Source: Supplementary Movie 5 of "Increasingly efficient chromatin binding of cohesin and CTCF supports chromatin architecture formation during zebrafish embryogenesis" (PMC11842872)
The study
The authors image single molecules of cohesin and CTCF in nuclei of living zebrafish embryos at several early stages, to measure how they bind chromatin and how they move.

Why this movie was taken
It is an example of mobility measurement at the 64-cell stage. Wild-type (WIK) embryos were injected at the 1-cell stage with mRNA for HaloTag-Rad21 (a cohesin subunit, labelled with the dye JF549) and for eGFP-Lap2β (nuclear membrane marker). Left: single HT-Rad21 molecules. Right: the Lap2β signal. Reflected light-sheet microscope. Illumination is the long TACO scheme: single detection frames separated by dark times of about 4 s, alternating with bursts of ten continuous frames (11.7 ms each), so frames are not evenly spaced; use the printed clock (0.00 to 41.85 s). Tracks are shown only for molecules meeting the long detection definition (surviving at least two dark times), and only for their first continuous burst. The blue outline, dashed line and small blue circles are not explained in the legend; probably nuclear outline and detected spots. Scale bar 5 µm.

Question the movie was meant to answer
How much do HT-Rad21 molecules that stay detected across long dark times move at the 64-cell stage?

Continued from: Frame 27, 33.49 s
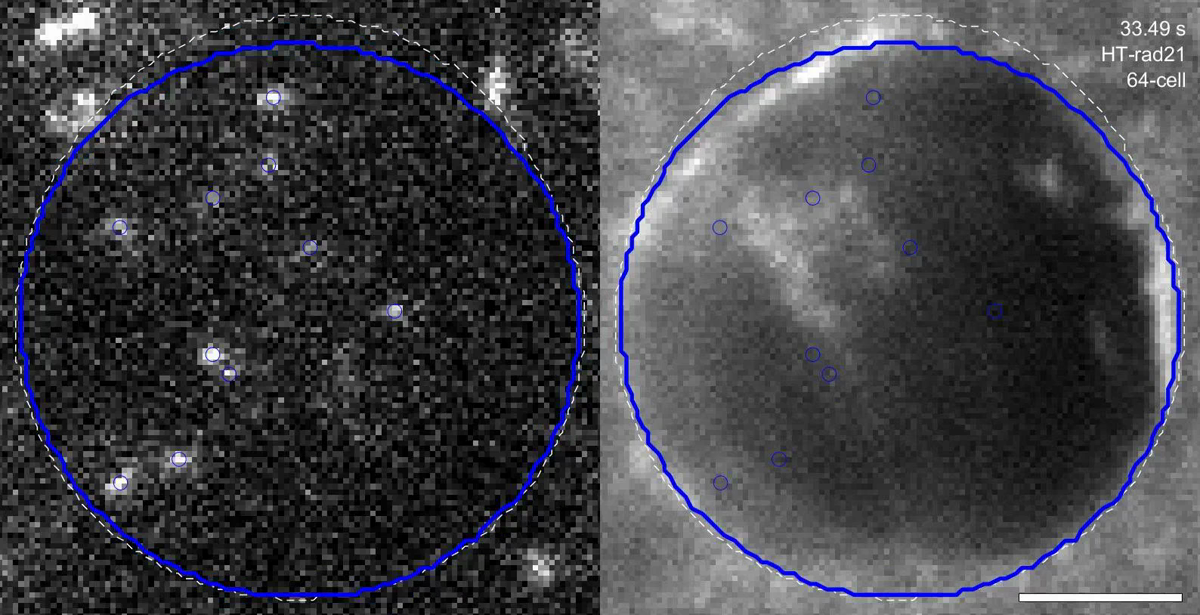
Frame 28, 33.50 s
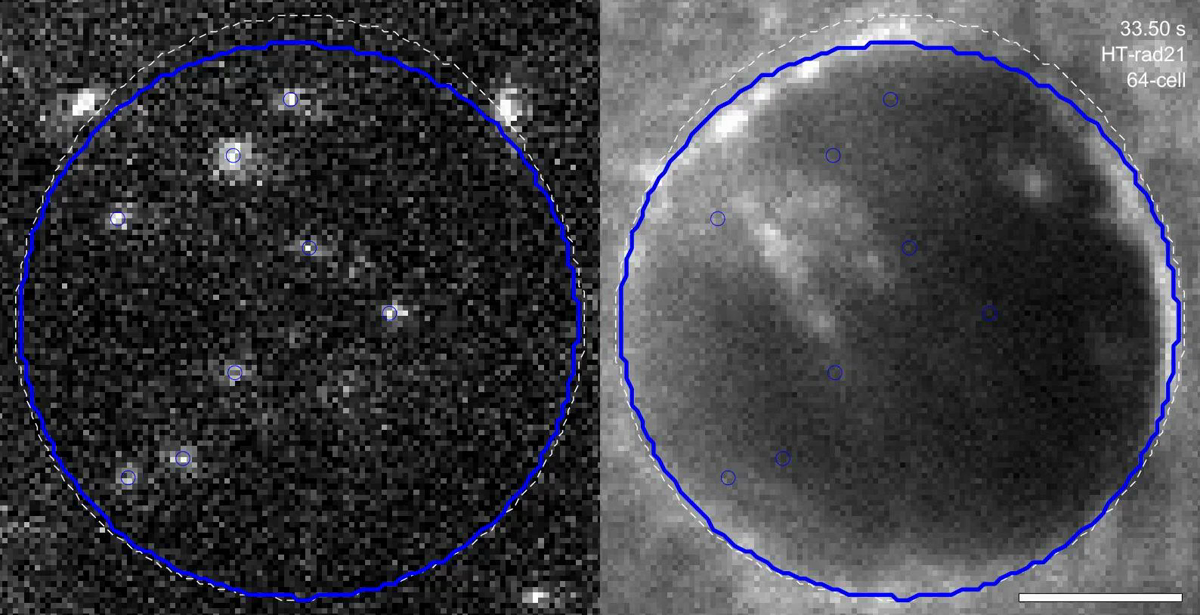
The rapid burst now removes one candidate for the deeper long-lived HT-Rad21 molecule without settling its identity. Of the two detections near its last position, the bright one has gone within 12 ms, as expected for a diffusing molecule crossing the thin sheet, although bleaching or blinking could also end it. The dim one has a close match about 0.2 µm away, so it may be the chromatin-bound molecule, but one short step does not exclude a newcomer or slowed Rad21.

Elsewhere Rad21 shows mixed mobility as detections fall from ten to eight. Three spots have matches within about 0.15 µm, consistent with chromatin-bound or briefly slowed cohesin, while two others shift about 0.3 µm. One near the top moved about 0.5 µm, suggesting free diffusion if it is the same molecule. A bright, broad spot appears over 1 µm from any earlier detection, so it probably just entered the sheet.

Refreshed Lap2β keeps its rim and internal streak, consistent with continued interphase.

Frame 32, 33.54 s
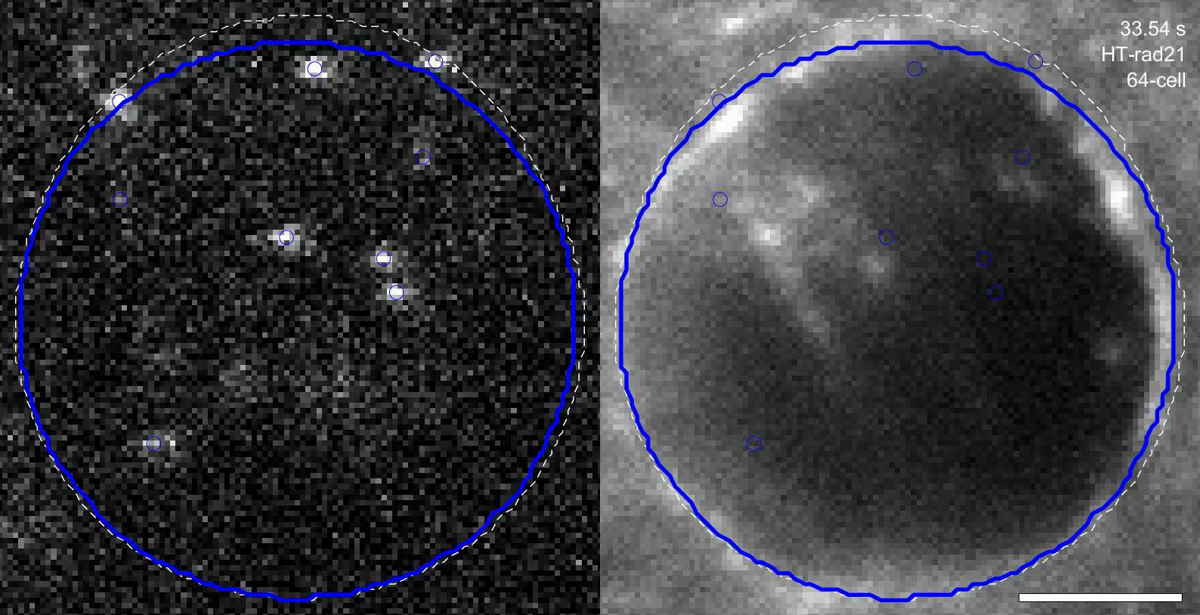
Rad21 now looks mostly mobile or only briefly held, with one exception. The stillest molecule, in the interior below the Lap2β streak, stayed within about 0.2 µm for four frames, then dropped below detection while a dim signal remained in place. Flicker or slight defocus therefore explains the gap better than release. It lies about 0.1 µm from where the deeper long-lived molecule was at 16.74 s, so it is probably that molecule, still bound to chromatin, although a replacement at the same site is possible.

Two spots near the nuclear centre were found in every frame but drifted 0.7 to 0.8 µm, one in steps of about 0.25 µm. This suggests Rad21 slowed by transient contacts rather than firmly bound. A newcomer beside them held still for one step, then shifted about 0.6 µm, through release or replacement. The bright, broad arrival smeared and vanished, supporting rapid passage through the sheet.

Refreshed Lap2β keeps its rim and internal streak, consistent with continued interphase.

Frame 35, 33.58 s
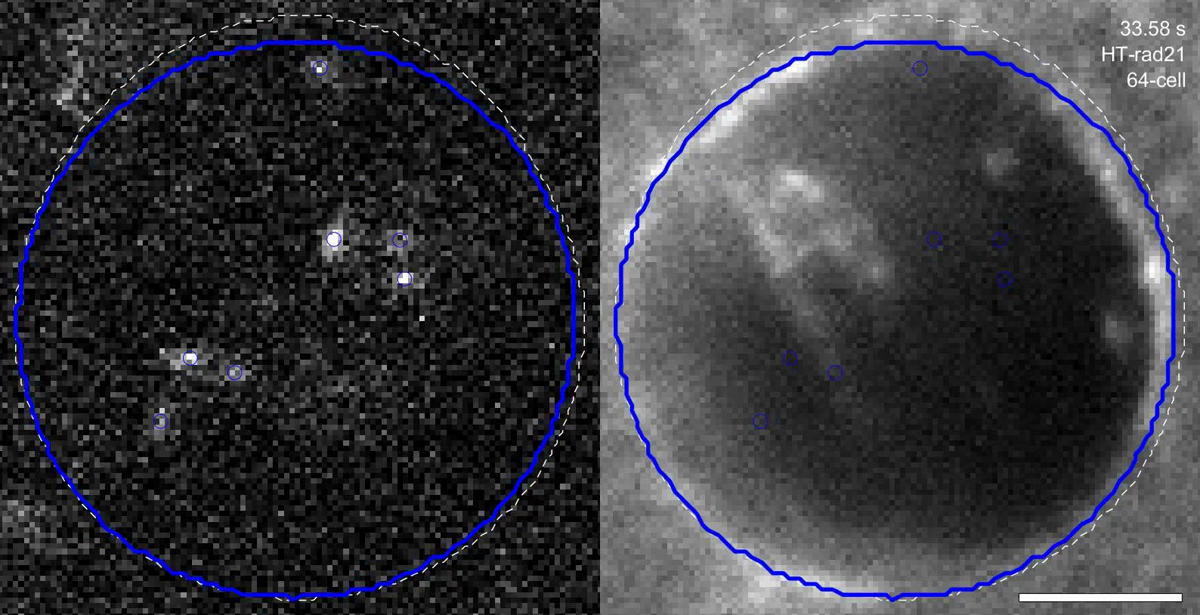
The stillest Rad21 of this burst is probably still bound to chromatin. Below the Lap2β streak it is detected again at the same place and stays within about 0.1 µm for three frames, so its dimming was flicker or brief defocus, not release. This fits the deeper long-lived molecule, although a replacement at the same site cannot be excluded.

Near the nuclear centre, three Rad21 molecules are found in every frame, and two seem to slow. One steps about 1.0, 0.4, then 0.15 µm; its neighbour about 0.4, then 0.2 µm or less. Free or loosely held cohesin may have been caught by chromatin, although so few steps could slow by chance and the large one could be a replacement. The third keeps drifting, about 0.75 µm in all, and dims.

Other Rad21 turns over: two bright rim spots vanish, while one at the top of the nucleus dims but stays, wandering by up to 0.35 µm per frame. A spot in the lower nucleus ends about 0.9 µm away through its last step, and a bright newcomer appears near the still molecule.

Refreshed Lap2β keeps its rim, and the internal streak now appears joined to a second, roughly parallel membrane, from remodelling or a change of plane; the nucleus is still in interphase.

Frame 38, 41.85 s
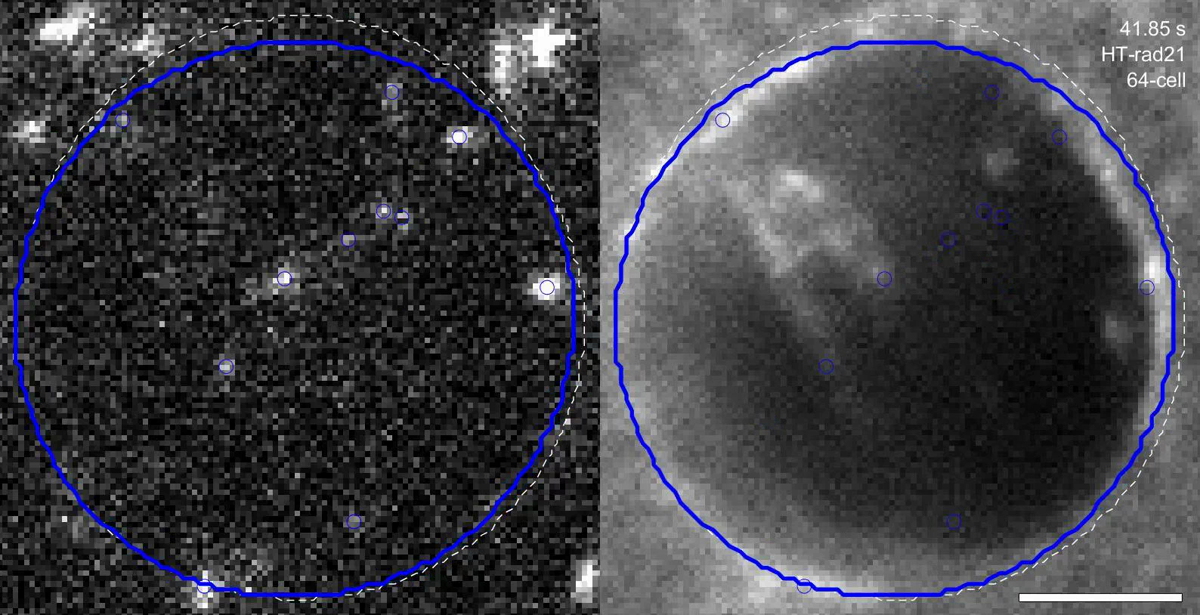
One HT-Rad21 molecule probably stays on chromatin through two more dark times. The still spot below the Lap2β streak drops below detection in the burst's last frame, though a dim signal remains there, then is redetected about 0.25 µm away after 4 s and about 0.15 µm from that after another 4 s. This favours flicker over release and again fits confined chromatin motion. Over all eleven sampled times since 0.00 s, a detection lay within 0.6 µm of this site, against at most six times anywhere else in the nucleus. Repeated chance arrivals are therefore unlikely, and it is probably the deeper long-lived molecule, whose first burst was drawn earlier.

The three central molecules behave differently. Two stepped about 0.5 µm at the end of the burst, and none has a match within 1.5 µm 4 s later, so the slowing I read as capture was at best brief, although bleaching could also end detection.

Detections rise from seven to eleven, several at the envelope. Bright bodies in the surrounding cytoplasm are more extensive than before, but they also appeared after most earlier dark times and faded during bursts. They are probably mobile multi-fluorophore particles, so the rim spots may not be nuclear cohesin. Lap2β appears held, so it adds nothing new.

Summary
Rad21 closes the cohesin ring. In other systems, cohesin extrudes chromatin loops and holds sister chromatids together. All eleven Lap2β images keep an intact rim, so this 64-cell nucleus appears to stay in interphase. Each is shown for three or four frames regardless of the clock; they were probably taken once per 4 s cycle, so they cannot time changes within a burst. Most HT-Rad21 detected at 0.00 s was gone by 4.19 s, and detections ranged from three to about seventeen, through diffusion, unbinding, movement through the thin sheet, or dye darkening in continuous light and recovery of signal in the dark. From 8.38 s two molecules carried tracks as long-lived detections, and both stayed nearly still to 8.48 s, as expected for chromatin-bound cohesin. The upper one became doubtful by 20.97 s. The deeper one has a plausible detection at every sampled time from 0.00 to 41.85 s, within 0.6 µm of one site, while no other site exceeds six of eleven times. It therefore probably dwelt for about 40 s, with brief flicker. Around these, other Rad21 crossed quickly, or, at 33.50 to 33.58 s, moved as if slowed. At this stage, a mixture of few stable and many mobile molecules is plausible, but one nucleus cannot give fractions.

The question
Partly answered. Over the 105 ms burst at 8.38 to 8.48 s, each tracked molecule ended about 0.1 µm from its start, and its positions spread over at most about 0.2 µm (deeper) and 0.3 µm (upper). The deeper molecule's displacement did not grow between 12 and 80 ms, so this spread is mostly localisation error (about 0.055 µm per axis) and gives only an upper limit on motion. It behaved the same at 20.93 to 21.04 s. Between sampled times about 4 s apart it shifted roughly 0.15 to 0.75 µm, typically 0.4 µm, yet all positions stayed within about 0.6 µm of their mean, suggesting confined motion with chromatin. The Lap2β images show the whole nucleus shifting by up to about 0.6 µm and partly back, which probably accounts for part of this. Two tracks, links across dark times and that nuclear movement prevent a diffusion coefficient or stage-wide conclusion.

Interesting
First, the Lap2β streak persists in all eleven images, and when they are paired in order with the eleven sampled times, the deeper Rad21 lies near its lower tip in each. This could mean chromatin is anchored to an infolding or karyomere remnant; other 64-cell nuclei in this study show similar internal membranes. Persistence is fairly sure; anchoring is a guess from one site, and the pairing in time is inferred. Volumetric imaging could compare Rad21 dwell and motion near and far from internal membranes.

Second, some Rad21 near the nuclear centre drifted in steps of about 0.25 µm at 33.50 to 33.58 s, between still and freely diffusing. This might reflect brief chromatin contacts. Confidence is low, since tracks are short and molecules may be swapped. Longer fast tracks, with the cohesin loader Nipbl reduced or a Rad21 mutant unable to join the ring, would test it.

Third, bright bodies recur just outside the envelope after dark times, most extensively at 41.85 s, and fade during bursts, possibly clustered cytoplasmic HT-Rad21 or autofluorescent granules. Their presence is clear, their identity is not. Uninjected and dye-only embryos, plus bleaching-step counts, would separate these.

